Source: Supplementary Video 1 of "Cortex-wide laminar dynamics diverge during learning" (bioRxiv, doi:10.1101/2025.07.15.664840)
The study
The authors train head-fixed mice on a whisker-based go/no-go texture task and use wide-field calcium imaging through the intact skull to follow layer 2/3 (L2/3) or layer 5 (L5) excitatory neurons across the dorsal cortex over 5-8 days of learning.

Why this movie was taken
It shows example activity through the trial. Left column: one L2/3 mouse (Rasgrf2-2A-dCre;CamK2a-tTA;TITL-GCaMP6f). Right column: one L5 mouse (Rbp4-dCre;CamK2a-tTA;TITL-GCaMP6f). Top row: naïve phase; bottom row: expert phase. Each panel is the left hemisphere from above; orientation is unlabelled, but the straight right edge should be the midline and the top anterior. Colour is GCaMP6f ΔF/F relative to the pre-cue baseline: L2/3 -1 to 1.2%, L5 -1 to 2%, so colours are not directly comparable between columns. No colour bar is printed; dark blue is presumably low, red to pink/white high. The printed clock runs from -3 to 2 s, apparently relative to texture stop (0 s); the auditory cue is about 2 s earlier, and the texture stays 2 s. Corrected rate 10 Hz. Trial type is not stated, probably Hit trials.

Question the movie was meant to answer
How does activity over the cortex vary through a trial, and does it differ between layers and between naïve and expert phases?

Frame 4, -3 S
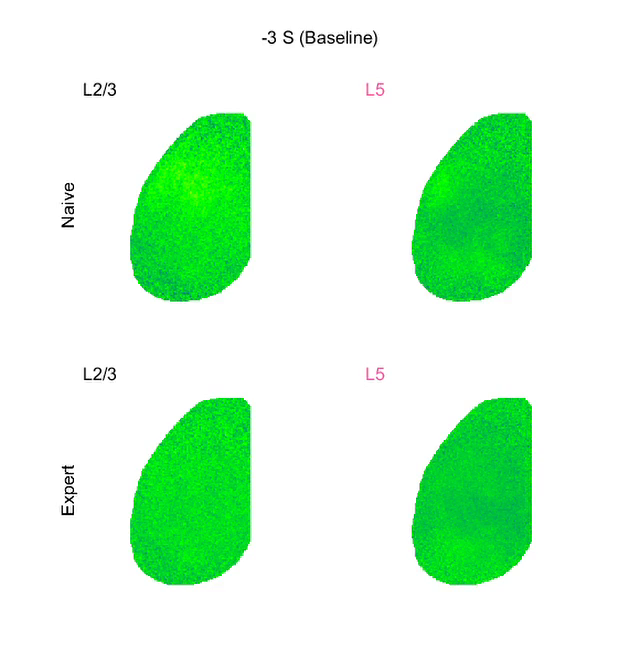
The dorsal cortex is waiting for a trial to start, and its excitatory neurons are close to their resting activity. Whisker input normally reaches barrel cortex through the thalamus. L2/3 neurons there relay it mainly to other cortical areas, including secondary somatosensory and motor cortex, while L5 neurons also project to striatum, thalamus, brainstem and other subcortical targets. GCaMP6f reports the calcium that enters these cells when they spike, summed over thousands of somata and processes per pixel; in the L5 mouse much of that light probably comes from apical dendrites near the surface. The cue, texture touch and choice will test which areas each layer recruits, and whether learning changes that recruitment.

At -3 s, about 1 s before the cue, ΔF/F is nearly even in all four maps, as expected when the pre-cue period is the reference. Weak structure remains: in the naïve phase, L2/3 is slightly raised in anterior-central cortex, and L5 at the anterolateral edge and posteriorly. In the expert phase L2/3 is flatter, and L5 keeps a faint posterior rise, around visual cortex. These differences probably reflect spontaneous activity, uninstructed movement or a fading signal from before the trial, and one frame cannot show that learning quietened the baseline.

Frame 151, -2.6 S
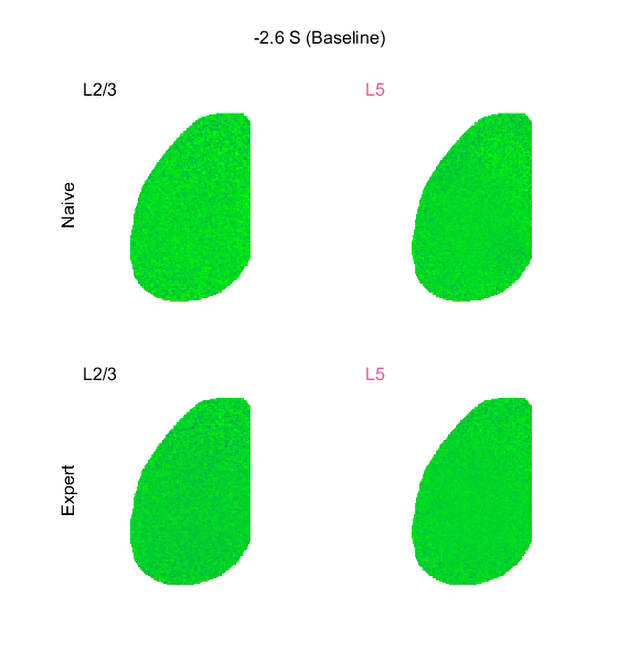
Nothing in this interval gives the neurons a signal to respond to, and no area in either layer shows a focal response; the cue is still about 0.6 s away. In the naïve phase, the weak anterior-central rise in L2/3 and the anterolateral and posterior rises in L5 are still faintly present at -2.8 s, but gone by -2.7 s. In the expert L5 mouse, the low central and medial cortex catches up with the posterior region by -2.7 s, and the whole map is then nearly level.

This settling is probably produced largely by the measurement. At -2.7 and -2.6 s the fine noise of all four maps falls together by about 30%, which is what happens when these frames themselves help to set the reference level; real quietening would not reduce noise equally in two mice and two phases. The earlier patches may still be brief spontaneous or movement-related activity, but their disappearance cannot be timed here, and the evenness does not mean that the neurons are silent or that naïve and expert baselines match.

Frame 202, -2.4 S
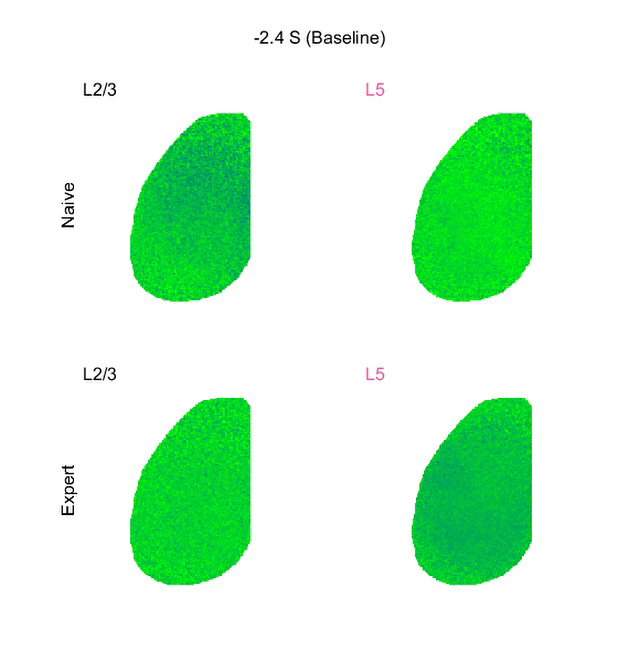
Resting cortical activity is drifting slowly and over wide areas, with the cue still about 0.4 s away. The maps stay level at -2.5 s, still close to the frames that seem to set the reference, and the drift shows at -2.4 s. In the naïve L2/3 mouse, GCaMP6f signal falls below reference through anterior-central and medial cortex, while posterior cortex stays nearer baseline. Anterior-central cortex was raised at -3 s, so a slow decline running through the reference period would explain both frames. In the expert L5 mouse, a slight dip grows over two successive frames, most clearly in lateral cortex and posteriorly, which makes frame noise less likely.

Naïve L5 rises weakly in central cortex, and expert L2/3 stays flat. Such broad changes could reflect falling or rising shared spontaneous drive, arousal, movement or residual blood-flow signal; a lower ΔF/F alone does not demonstrate inhibition. Because the layers come from different mice and the direction differs between phases, these drifts show neither layer-to-layer signalling nor a learning effect.

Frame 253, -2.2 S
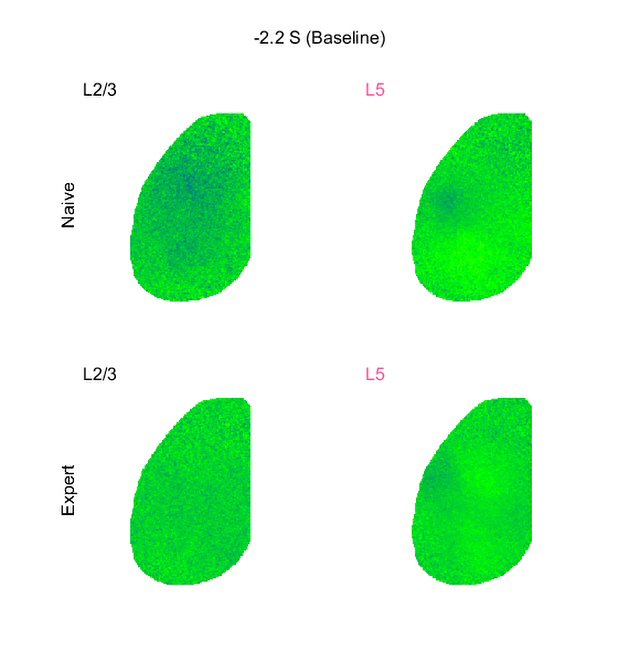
L5 activity now separates by region instead of drifting as one sheet, with the cue still about 0.2 s away. In the naïve phase, L5 signal falls in a compact lateral patch while posterior cortex, probably visual and neighbouring association areas, rises over both frames. In the expert phase, a similar lateral patch stays low as central cortex, roughly limb somatosensory, and posterior cortex rebound to slightly above reference, most of it in the last 0.1 s. The earlier broad dip was therefore transient. The patch lies far laterally, in front of where barrel cortex should be, so it is more likely face or mouth somatosensory cortex.

Less spiking there, perhaps with quieter face movement, while other networks become active would fit; inhibition or blood flow could also contribute. Its recurrence in both phases argues against learning as its origin.

In naïve L2/3, the midline recovers while central and lateral cortex stay low; expert L2/3 hardly changes. Nothing yet amounts to a cue response.

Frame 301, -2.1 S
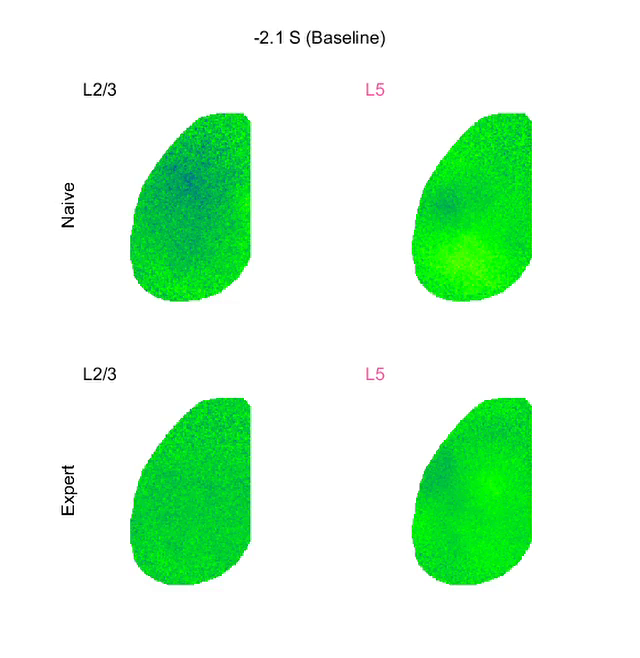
L5 neurons in posterior cortex of the naïve mouse keep building activity with about 0.1 s left before the cue. GCaMP6f signal there now peaks in a focus around visual and posterior parietal cortex. It has climbed over three successive frames, which points to sustained or repeated spiking in the population rather than frame noise. Anterolateral cortex also rises slightly, yet the lateral patch between them stays low and its dip now reaches weakly toward the midline. One global drive would lift all three together, so separate networks are probably involved, perhaps with movement or arousal engaging posterior cortex. Anticipation of the cue is possible, but there is no behavioural trace to test it.

In the expert phase, L5 keeps its low lateral patch and raised central cortex, while posterolateral cortex recovers a little. Naïve L2/3 falls further in anterior-central cortex as a medial strip, perhaps retrosplenial, rises; expert L2/3 barely changes.

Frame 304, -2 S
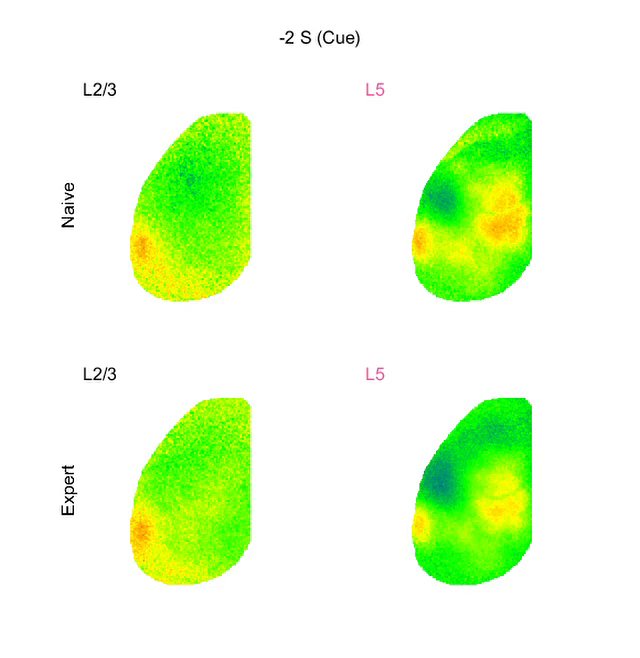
The auditory cue reaches cortex, and both layers respond within one 0.1 s frame. In all four maps a compact focus appears at the posterolateral edge, where auditory cortex should lie, as expected of a fast relay through auditory thalamus. It confirms the assumed orientation, and its presence in naïve mice means learning is not needed for it.

Beyond this focus the layers differ. L2/3 rises broadly, most along the posterior rim toward visual cortex, and least in anterior-central cortex. L5 adds a strong two-lobed central-medial patch, probably limb and trunk somatosensory cortex, perhaps driven by a startle-like body movement; an earlier L2/3 study of this task also saw anterior-medial and hindlimb areas join auditory cortex after the cue (PMC7142160). In the expert it grows where signal was already raised, so part may precede the cue.

The low lateral L5 patch deepens, more in the expert. It sits well in front of the auditory focus, which fits face or mouth cortex better than secondary somatosensory cortex. Reduced drive or sound-recruited inhibition could explain it; the onset seems too fast for cue-evoked blood flow.

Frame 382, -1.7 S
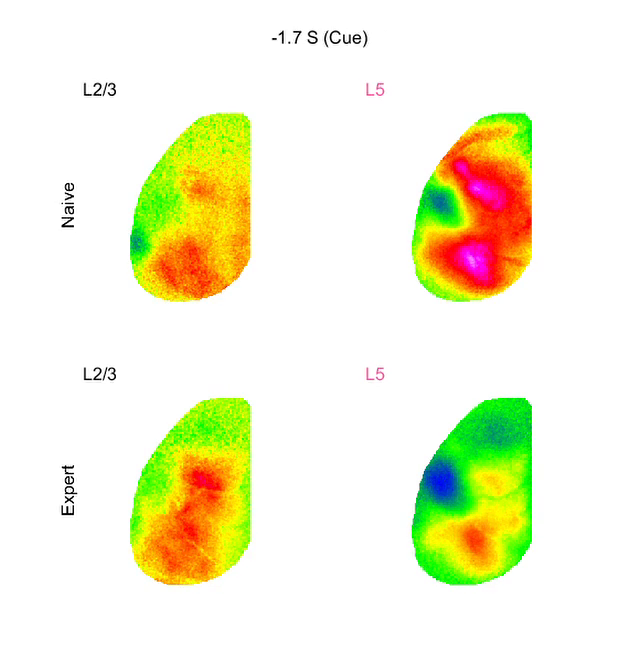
The cue response passes from a brief auditory event to a sustained network state. The auditory focus fades within about 0.1-0.2 s in naïve L2/3, where a small edge region then falls below reference, so post-response inhibition or rising blood volume may add to indicator decay; in the other maps it fades more slowly. Activity shifts to posterior cortex, probably visual and parietal association areas. In expert L5 it first forms a band reaching the auditory edge, then contracts to a posterior focus, consistent with spread from auditory cortex, although parallel thalamic or arousal drive could do the same.

The layers now differ between phases in opposite directions. Naïve L5 surges across central, posterior and anterolateral cortex, mostly by -1.9 s; expert L5 stays modest, with frontal cortex low and the lateral patch still sinking. Expert L2/3 recruits a central focus, probably limb somatosensory-motor, earlier and more strongly than naïve L2/3. Learning may restrain L5's cue response while strengthening that of L2/3. The study's companion map of correlation with learning points the same way, clearly negative across L5 and weakly positive in central and posterior L2/3, but changed movement or arousal could contribute, and each layer is one mouse.

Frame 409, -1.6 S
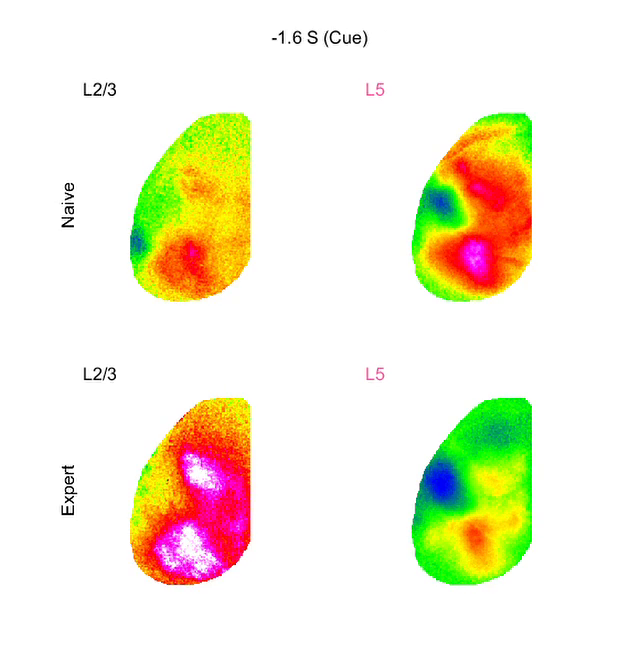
In the expert mouse, L2/3 appears to enter a widespread, strongly active state within 0.1 s. Its existing central and posterior foci, probably limb somatosensory-motor and visual-parietal cortex, rise to the top of the scale, and medial and frontal cortex join them. Lateral cortex rises least. GCaMP6f can rise this fast if many neurons spike together, and movement or arousal after the cue could drive that. But nearly the whole map steps up at once, so an illumination or averaging artefact could add to it; the next frames must show whether it lasts.

Naïve L5 is already past its peak: its central and anterolateral signal falls while the posterior focus persists, so activity in posterior cortex outlasts the first surge. Naïve L2/3 sharpens a posterior focus, with auditory cortex still below reference. Expert L5 barely changes, its lateral patch still low. The contrast between phases therefore widens in L2/3, though saturation hides its full size.

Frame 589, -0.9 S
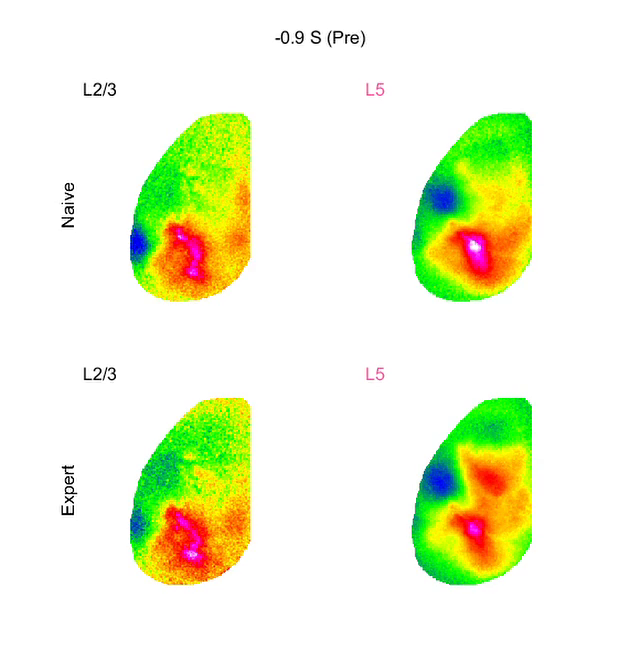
Activity withdraws from the widespread cue response and concentrates in posterior association and visual cortex. L2/3 now forms a curved strip there in both phases, probably running from the rostrolateral area beside barrel cortex back into visual areas, and L5 a narrower focus that sharpens toward its anterolateral end. In naïve L2/3 the anterolateral end climbs from about -1.2 s and is still rising, while the part behind it has passed a peak near -1.1 s; signal that moves like this suggests continued spiking rather than lingering calcium. In an earlier study of this task in the dark, L2/3 rostrolateral cortex became active as the texture approached (PMC7142160), so sound, whisking or anticipation could drive it without sight.

The expert L2/3 surge lasted several frames and faded gradually, its posterior part last, making a one-frame artefact less likely. Its contrast with naïve L2/3 was transient: the two maps now nearly match, with auditory cortex low.

In L5 the contrast reverses. The naïve central surge collapses early, whereas expert central cortex, probably limb somatosensory-motor, climbs from about -1.3 s. Learning may therefore shift the timing of L5 activity rather than simply restrain it, with preparatory movement an alternative. The low lateral L5 patch, deepest around -1.4 s, eases slightly in both phases.

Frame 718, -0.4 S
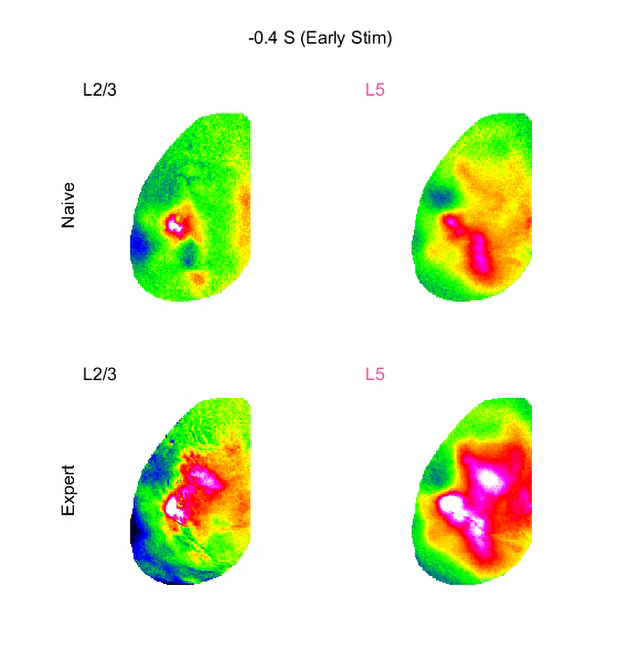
Activity passes forward from rostrolateral association cortex into barrel cortex, probably as whiskers begin to meet the approaching texture. In naïve L2/3, the curved strip shrinks by -0.7 s to one compact focus at its anterolateral end. The rostrolateral part peaks at about -0.8 s and then fades, while the front of the focus, where barrel cortex should lie, is still climbing; posterior cortex just behind sinks below reference, suggesting lost drive or local suppression. In an earlier version of this task rostrolateral cortex led barrel cortex, and first contact came on average about 0.33 s before the stop (PMC7142160), so the early rise may be anticipation, whisking or early contact. L5 brightens at the matching site, more strongly in the expert, but keeps its posterior focus. The low lateral L5 patch, in front of this focus and so probably face or mouth cortex, climbs back toward reference.

In the expert, both layers add central cortex, probably limb somatosensory-motor. L5 builds over several frames until its barrel and central foci and part of the posterior one saturate; L2/3 jumps at -0.7 s, then its central activity contracts as barrel cortex strengthens. Learning may widen recruitment, or the expert may be moving in preparation. Vessel-like streaks in expert L2/3 suggest brain motion, making its abrupt step and low rim less trustworthy than its persistent foci.

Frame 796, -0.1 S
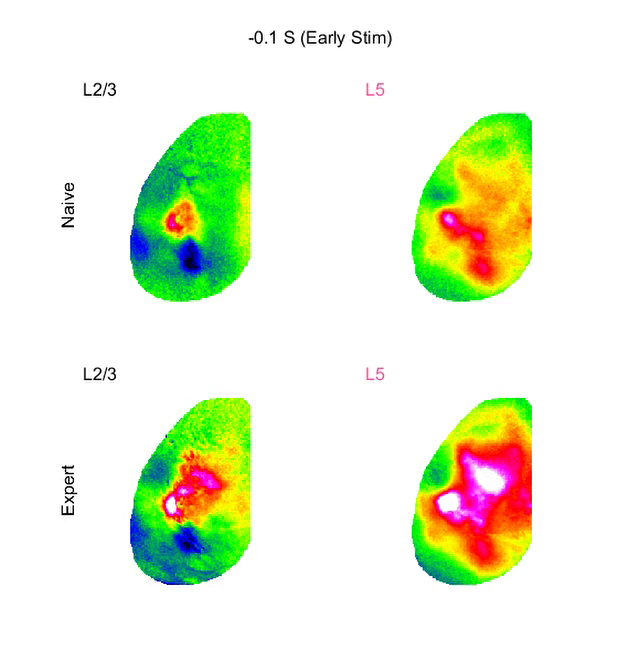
Barrel cortex reaches its touch peak while activity in posterior cortex is withdrawn, as the texture nears its stop. In the naïve phase both layers peak there at about -0.3 to -0.2 s, close to when whiskers first met the texture on average in earlier work on this task (PMC7142160). Naïve L2/3 then drops below saturation by -0.1 s, perhaps through adaptation or weaker contact. In the expert, barrel cortex stays saturated in both layers, and L5's central focus, probably limb somatosensory-motor, grows, which fits learned preparation or movement.

Behind the barrel focus, where the strip was active earlier, naïve L2/3 sinks steadily to a deep trough, and expert L2/3 develops a matching one from about -0.2 s. The naïve trough deepens even as the barrel focus fades, so simple surround inhibition from barrel cortex is unlikely. Local suppression after the strip's activity is possible; delayed blood-volume absorption could also darken it on this timescale. L5 posterior activity fades too but stays above reference, so the layers diverge here, though in different mice.

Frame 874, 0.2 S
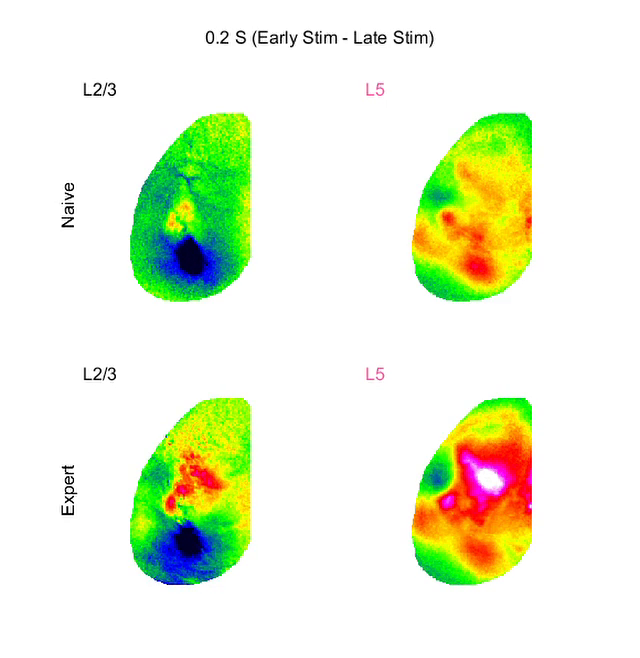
Once the texture stops, the touch response decays while body-related activity outlasts it. Barrel signal falls steadily in all four maps, as expected if whisker drive drops or adapts; in naïve L2/3 only a weak remnant is left. The expert retains more, but its barrel foci fade faster than central cortex, which stays saturated in L5 and strong in L2/3. Separate, sustained drive there probably reflects movement or preparation. In the expert, the lateral face-area patch in L5 had returned to about reference and now dips again slightly.

The posterolateral edge, around auditory cortex, changes the other way: it recovers to about reference in naïve L2/3, slightly overshoots it in expert L2/3 and rises clearly above it in L5, mostly by 0.1 s. The sound of the texture motor stopping could explain this in both phases, as could secondary somatosensory input.

The L2/3 trough reaches the bottom of the display range and spreads over visual cortex, while L5 keeps a posterior focus at nearly the same site. This could be layer-specific suppression, but it does not rule out blood volume: in mice expressing activity-independent GFP, such absorption changes can rival calcium signals and vary with region and depth (PMC12119086), and stronger calcium in L5 could mask them.

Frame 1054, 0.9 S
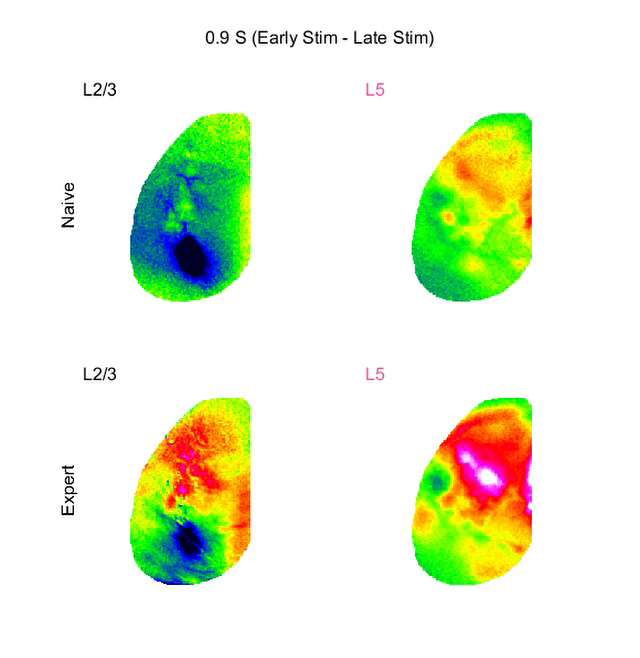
In the expert, cortical activity moves from sensory areas into frontal, probably motor, cortex, as expected if the animal turns touch into a choice or lick. Expert L2/3 recruits frontal cortex steadily, levelling off by about 0.8 s. In L5, frontal signal rises as the saturated central focus extends anterolaterally, clearly by 0.6-0.7 s, while barrel and posterior foci fade. Naïve L5 makes the same shift only weakly, and naïve L2/3 shows no lasting one. Learning may link touch to motor networks in both layers, but licking itself could drive this: mice in an earlier version of the task were free to lick before the response window, with pronounced licking starting about 0.5 s after the texture stopped (PMC7142160). No behaviour is shown here.

Medial cortex, perhaps retrosplenial, climbs in expert L2/3, and expert L5 nears saturation along the midline; in naïve L2/3 it rises at 0.3 s and fades again.

In naïve L2/3, the barrel remnant fades to about reference while lateral and central cortex sink and dark vessel-like branches sharpen, so delayed blood-volume absorption probably contributes to the low signal. The expert trough contracts instead.

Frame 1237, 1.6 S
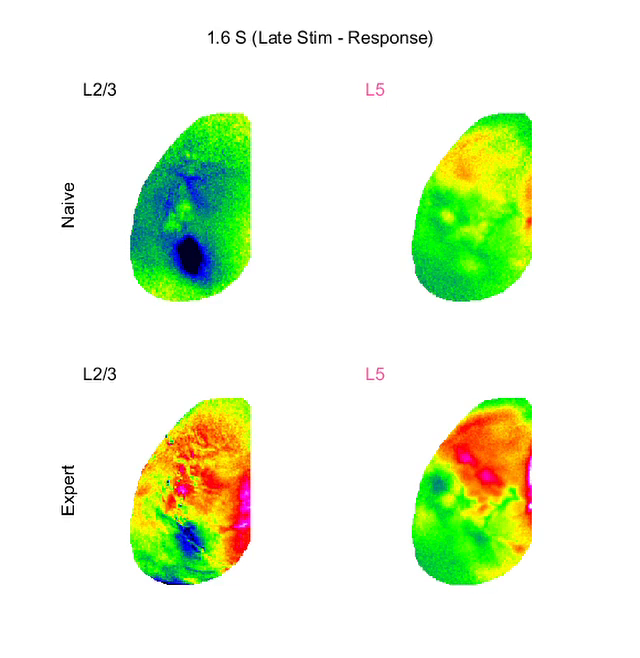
In the expert, body-related and then frontal activity winds down in L5, while L2/3 shifts toward medial cortex. L5's central focus loses most of its saturation from about 1.0 s, frontal cortex holds a plateau until about 1.4 s before it falls, and posterior and auditory-edge activity returns toward reference. L2/3 frontal cortex is almost unchanged, weakening only where it borders central cortex, but the medial strip, probably retrosplenial, climbs toward saturation, mostly from 1.4 s. Naïve L2/3 keeps no such rise, so the strip could carry learned outcome expectation or body-state signals; brain motion or blood in the midline sinus could also contribute. L5's midline stays high too, but falls and narrows.

In earlier versions of this task, reward was available only after the texture had left and a second cue sounded (PMC7142160). The frontal plateau comes before that, so it fits preparation, early movement or licking ahead of the reward window; the movie cannot separate these.

Naïve L5 keeps only weak frontal and midline activity. The L2/3 trough shrinks, more in the expert, which suits clearing blood volume, though recovery from suppression would look similar.

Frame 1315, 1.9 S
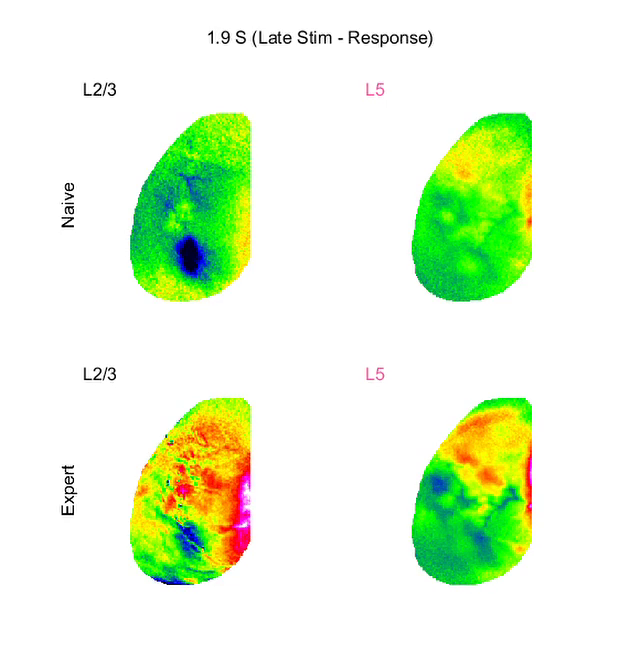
The layers part further as the texture nears withdrawal: L5 networks wind down while L2/3 sustains medial activity. In expert L5, frontal and central signal keeps weakening over three frames, and barrel and posterior cortex slip to or below reference, as does the lateral face-area patch. Falling movement or preparatory drive would fit, and delayed blood volume could add to the dips. Expert L2/3 barely loses frontal signal, and its medial strip, probably retrosplenial, climbs further into saturation. Naïve L2/3 regains a weaker medial rise, mostly by 1.8 s, so learning may amplify this late signal rather than create it; brain motion or sinus blood remains possible.

In naïve L2/3, lateral and central cortex recover and the dark vessel branches fade, as clearing blood volume would predict, although the trough shrinks only slightly. Expert L5 now dips near the site of the L2/3 trough, so low signal there is not peculiar to L2/3.

The printed label, "Late Stim - Response", probably marks the gap between those two windows, so this decline comes before the animal is cued to respond.

